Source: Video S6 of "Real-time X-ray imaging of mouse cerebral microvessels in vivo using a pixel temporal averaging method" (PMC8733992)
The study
The authors film iodine contrast agent in the brain vessels of live, anaesthetised adult male ICR mice and test pixel temporal averaging (PTA), in which each pixel's intensity is averaged over a sliding time window, intended to reduce tissue motion (breathing, heartbeat) and random noise.

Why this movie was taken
Most of the work used synchrotron X-rays; this movie tests the method with a laboratory micro-focus X-ray tube (tungsten target, 80 kV, 500 µA). It is a single greyscale panel of PTA-processed projections. Grey level reflects X-ray absorption; there is no fluorescent marker. Iodine, which absorbs X-rays, was injected into the internal carotid artery (described for the synchrotron experiments, presumably the same here). Acquisition was 5 frames per second, 200 ms exposure, effective pixel size 26 µm. The averaging window, the timing of the movie frames and the injection moment are not stated; there is no printed clock or scale bar.

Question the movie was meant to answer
What can be seen of contrast agent perfusion in the mouse brain with a laboratory X-ray source after PTA processing?

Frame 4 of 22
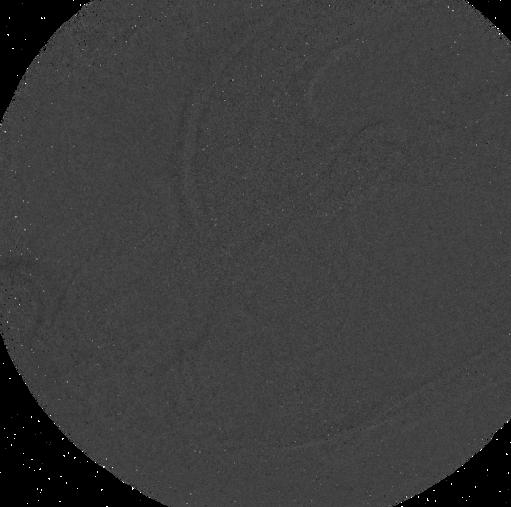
The system is the blood supply of a living mouse brain. Each internal carotid artery feeds the circle of Willis at the brain's base, from which the anterior and middle cerebral arteries branch over and into the cortex. Blood then crosses the capillaries and drains through veins into the dural sinuses. In rodents a bolus typically makes this passage within a few seconds at most. Blood absorbs X-rays almost as brain tissue does, so vessels stay hidden until iodine fills them. Iodinated agents normally remain inside brain vessels, held back by the blood-brain barrier's tight junctions, so added absorption would report where injected blood has arrived and, as it fades, where it has been washed out.

At this moment the circulation carries barely detectable iodine: no continuous, branching arterial tree stands out from the tissue. The first frame is blank and serves as the reference, so the curved contours with adjoining light and dark edges are probably skull and other head borders displaced from it by breathing or heartbeat. A few faint absorbing streaks near the field edge are probably the first trace of arterial filling, although one frame cannot exclude motion. Comparison with the unprocessed companion movie (Video S5) indicates that each frame averages about 11 exposures, five on either side, so iodine can show here up to five frames before it truly arrives. The injection moment remains unknown.

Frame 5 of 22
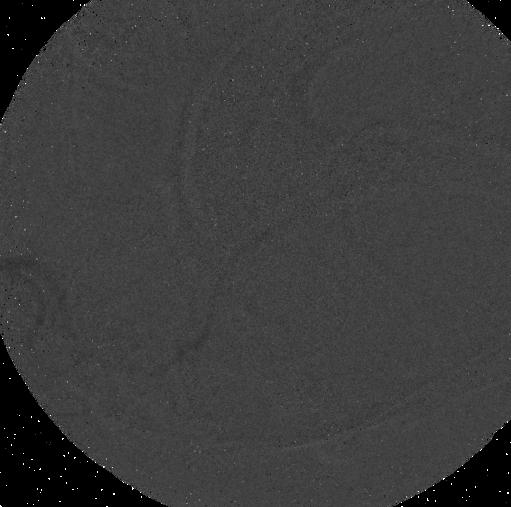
Iodinated blood is probably now entering one of the larger arteries supplying this brain. A smooth, curved path, already faintly absorbing in the previous frame, has darkened along part of its length, and a short band and adjoining curved streaks near the edge of the field have also become more distinct. The paired light and dark edges of the probable skull borders have not grown with them. Motion should strengthen such edges too, so absorption rising along the path alone favours iodine over displacement and strengthens the reading of very early filling.

The signal is confined to a few broad paths, with no fine branches or general darkening of tissue, as expected when contrast occupies feeding trunks before smaller arteries and capillaries. I cannot name the vessel, perhaps the internal carotid or a main branch, or tell flow direction. The gentle rise partly reflects averaging, which spreads a sharp arrival over several frames. Further darkening and branching would confirm filling.

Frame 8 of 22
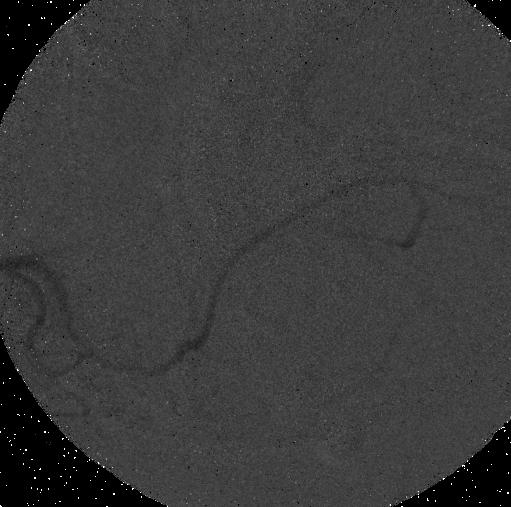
Iodinated blood now fills a continuous arterial route, confirming that the earlier streaks were vessels. Two curved channels diverge from a dark trunk at the field edge; the outer one meets a small junction and appears to continue into a long sinuous artery. Absorption rose steadily along fixed paths while the skull-border residues nearly vanished, as expected when contrast replaces unlabelled blood.

The trunk and middle of the artery showed first, and the sharp hook at its far end and a faint branch beyond it followed, suggesting flow away from the trunk. That order is tentative because averaging smooths arrival, and wider segments or those running along the beam absorb more. The darkest kinks may reflect such foreshortening or overlap.

No dense cortical tree or tissue blush is visible, so filling appears confined to larger arteries. This sparsely branched route could be the internal carotid and a cerebral branch, but in mice the carotid also supplies the pterygopalatine artery outside the brain, so I leave it unnamed.

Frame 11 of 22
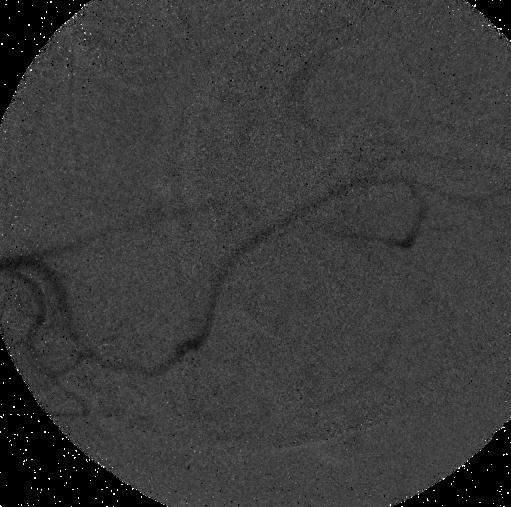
More of the arterial route now carries detectable iodine, and its side branches are appearing. The trunk, long sinuous artery and distal hook all absorb more strongly along unchanged paths. Part of this rise is the average taking in more filled exposures: in the unprocessed companion movie (Video S5) these arteries fill steeply within a few exposures. Thin branches now extend past the hook, and a faint, nearly straight vessel reaches away from the trunk, lengthening over successive frames.

This last vessel lies close to the apparent inlet yet shows late, so distance alone does not explain the order. It is probably narrower, giving X-rays a shorter path through iodine, or it fills more slowly. It may also merely cross the trunk in projection rather than arise from it.

Skull-border residues returned abruptly at frame 10, when an early, displaced exposure dropped out of the average, so they do not mark a new head movement at that moment. The broad curved shadow that appeared with them is therefore doubtful as a vessel. Tissue below the artery has begun to darken slightly, too little as yet to call a capillary blush, and I see no venous drainage, so the clear filling still looks arterial.

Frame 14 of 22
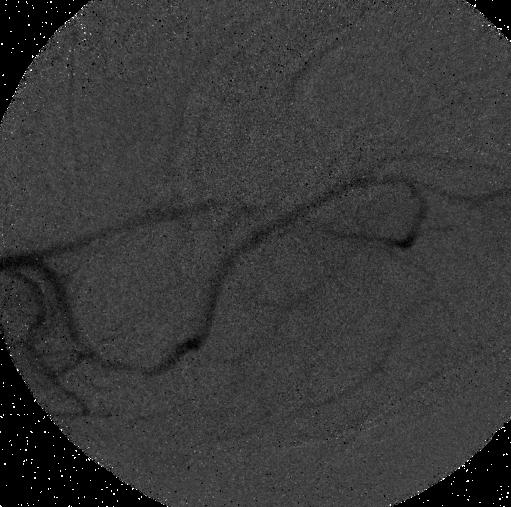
Iodine is now spreading beyond the large arteries into tissue. A diffuse darkening has developed below the sinuous artery, inside its hook and beyond it, while the head above the artery and the outer rim of the field have hardly changed. A regional, boundary-limited change of this kind is probably a blush from many vessels too small to resolve, including capillaries, although some of that tissue may lie outside the brain.

The nearly straight vessel near the trunk has gained the most among the large vessels, nearly doubling its contrast since frame 11. It darkens first beside the trunk and then farther along, which suggests flow away from the trunk and makes a returning vein less likely. It now looks about as broad as the sinuous artery, so my earlier suggestion that it showed late because it is narrower seems wrong. Slower flow, or initial dilution by unlabelled blood from another source, is more probable.

The sinuous artery gains about a third in contrast, much of it because averaging still adds filled exposures. The small branch beyond the junction near the trunk is clearly outlined, and faint, thin curved lines emerge in the darkening tissue. Some are probably fine branches filling, though I cannot tell arteries from early veins.

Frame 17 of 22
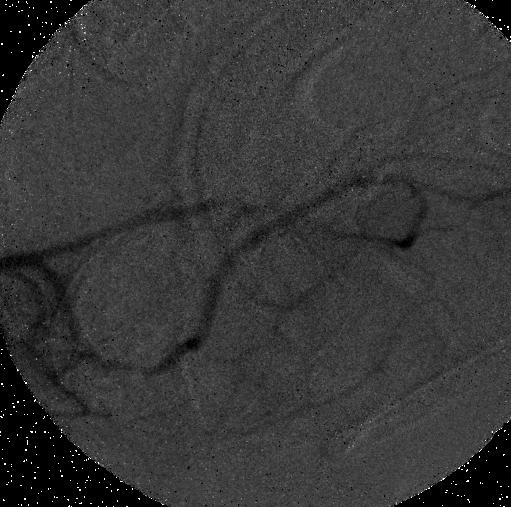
Iodinated blood is still building up in the tissue and the nearly straight vessel, while the sinuous artery has changed little. The diffuse darkening below the sinuous artery and around its hook deepened up to frame 16, while tissue above the artery stayed near baseline. Iodine is therefore accumulating in small, unresolved vessels, probably including capillaries. The straight vessel now absorbs strongly along most of its visible length, and the sinuous artery is near a plateau, with iodine entering about as fast as it leaves.

At frame 17 the hook and tissue became slightly paler. This is not good evidence of washout: from this frame on, the average includes the last exposure of the unprocessed companion movie (Video S5), which shows the head displaced and no detectable iodine. Its complete emptiness directly after strongly filled exposures suggests a gap or an out-of-order frame.

The curved channel between the trunk and the junction is less sharply bounded because the tissue beside it has darkened and displaced skull edges overlap it; its own absorption has not fallen since frame 14. In the tissue below the artery, a thin, angled line has become clearer and is probably a small vessel filling. Other new arcs there may be bone edges. Identifiable venous drainage is still missing.

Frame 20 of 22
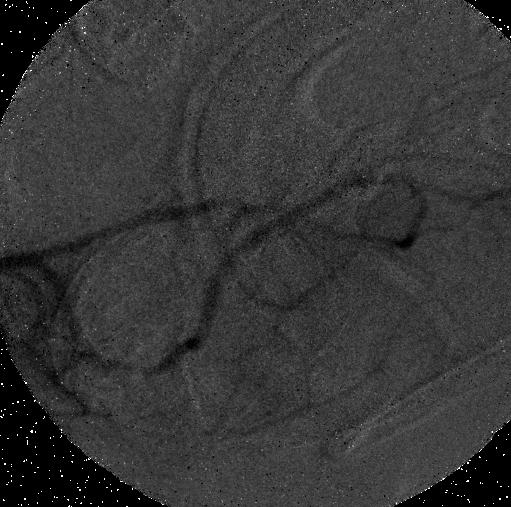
Iodinated blood is still reaching the far end of the nearly straight vessel. A faint continuation beyond its previously clear end has strengthened and now approaches the sinuous artery. This extends the trunk-to-periphery filling seen earlier and fits slow or initially diluted flow. Whether the two vessels join or only cross in projection cannot be told from one viewing angle.

The trunk, sinuous artery and hook remain strongly absorbing with little change, so supply and outflow still look nearly balanced. The curved channel near the trunk holds its absorption, which argues against early washout there. Skull-border residues intensified and then partly subsided, as recurring head displacement, probably breathing, would produce.

The thin angled line below the artery strengthens together with the straight vessel's far end. It is also plain in unprocessed exposures (Video S5) taken while the skull is at rest, so it is a filled vessel, perhaps fed by the same slower route. The tissue around it continues to darken while tissue above the artery does not. The shading is made patchy by displaced bone edges, but its steady, regional growth fits iodine gathering in unresolved small vessels. I see no clear venous drainage.

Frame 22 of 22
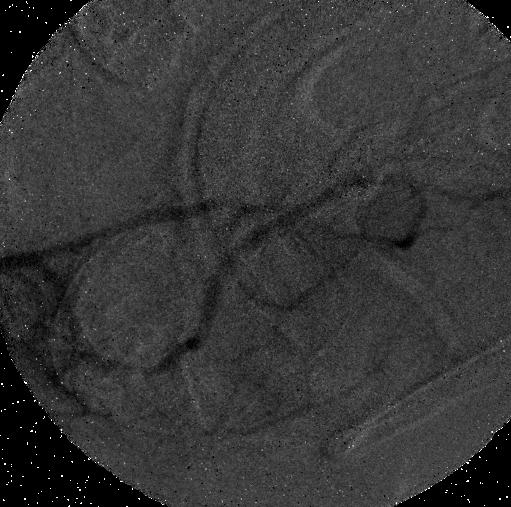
The large vessels remain filled with iodinated blood as the movie ends, and the surrounding tissue is still gaining iodine. The trunk, the sinuous artery and the nearly straight vessel keep their paths and most of their absorption, so delivery and outflow in them look roughly balanced. The faint continuation toward the sinuous artery and the thin angled line below it have strengthened slightly, so this slower route may still be filling. The hook and the curved channels stay close to their level of the last few frames, with no trend that would mark dilution by unlabelled blood.

The diffuse darkening below the sinuous artery and around its hook is at its deepest, while tissue above the artery is unchanged. Single capillaries cannot be seen, since their lumens in the brain are only about 2–5 µm wide [PMC10503221] against a 26 µm pixel, but many together would darken tissue in this way. Arterioles and early venules probably contribute, and part of the territory may lie outside the brain.

The system is therefore seen filling its arteries to a plateau and then its small vessels, with no clear washout or venous drainage. The averages here rest on few exposures, several displaced and one without iodine, so they would understate the final filling.

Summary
The carotid circulation delivers blood through large arteries to finer branches, capillaries and veins. Iodine reveals only vessels reached by labelled blood. Times are frame numbers; if frames are 0.2 s apart, 22 frames span about 4.4 s. Comparison with the unprocessed companion movie (Video S5) indicates that each frame averages about 11 exposures centred on it, fewer at the ends, so arrivals are smeared by up to five frames either way. A first trace of iodine appeared around frames 4–5. By frame 8 iodinated blood filled a trunk, two diverging curved channels and a long sinuous artery ending in a hook. Side branches emerged by frame 11. A nearly straight vessel beside the trunk reached half its final contrast about four frames after the sinuous artery, and its far end approached that artery by frame 20. From about frame 14 tissue below the sinuous artery and around the hook darkened diffusely, and it was darkest at frame 22, while tissue above did not: a probable blush of unresolved small vessels. The sinuous artery levelled off from about frame 15. No clear washout or venous drainage is seen. Skull-border residues grew late, as displaced exposures, probably breaths, made up more of the average.

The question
Largely answered. After PTA, the laboratory source shows iodinated blood filling large arteries and some side branches, in order: the sinuous route by frame 8, then the straight vessel by frames 14–17, with diffuse tissue filling from about frame 14. Frames 8, 14 and 16 show this best. Individual capillaries lie far below the pixel size, and veins are not identified. Some vessels and blushing tissue may lie outside the brain. Against Video S5, PTA lowers random noise roughly threefold and greatly weakens the skull residues of displaced exposures. The cost is blurred timing: unprocessed arteries fill steeply within a few exposures, and here they appear to fill gradually.

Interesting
1. Two routes beside one trunk filled at different times. The unprocessed movie shows the same delay, about four to five exposures (roughly 1 s if consecutive), so averaging did not create it. Iodine in the straight vessel may have been diluted by unlabelled blood, perhaps through circle of Willis collaterals, or may have moved more slowly. The delay is clear, its cause uncertain. Three-dimensional angiography would identify the vessels and show whether they join; repeating the injection with the opposite carotid briefly occluded would test dilution.

2. Tissue kept gaining iodine after the sinuous artery had levelled off. This is the order expected when steadily labelled blood fills small vessels downstream, and it suggests a sustained injection. I am fairly sure of the blush, less sure which tissue it is. The last unprocessed exposure shows no iodine, too abrupt for washout in 0.2 s, so a recording gap or misplaced frame is likelier; the late averages include it. A longer recording with a timed bolus would show washout and veins.

3. Absorption is focally high at the sinuous artery's lower bend and at the hook. Foreshortening or overlap is likeliest; true widening is possible. The dark spots are clear, but one projection cannot explain them. Rotated views or a vascular cast would.

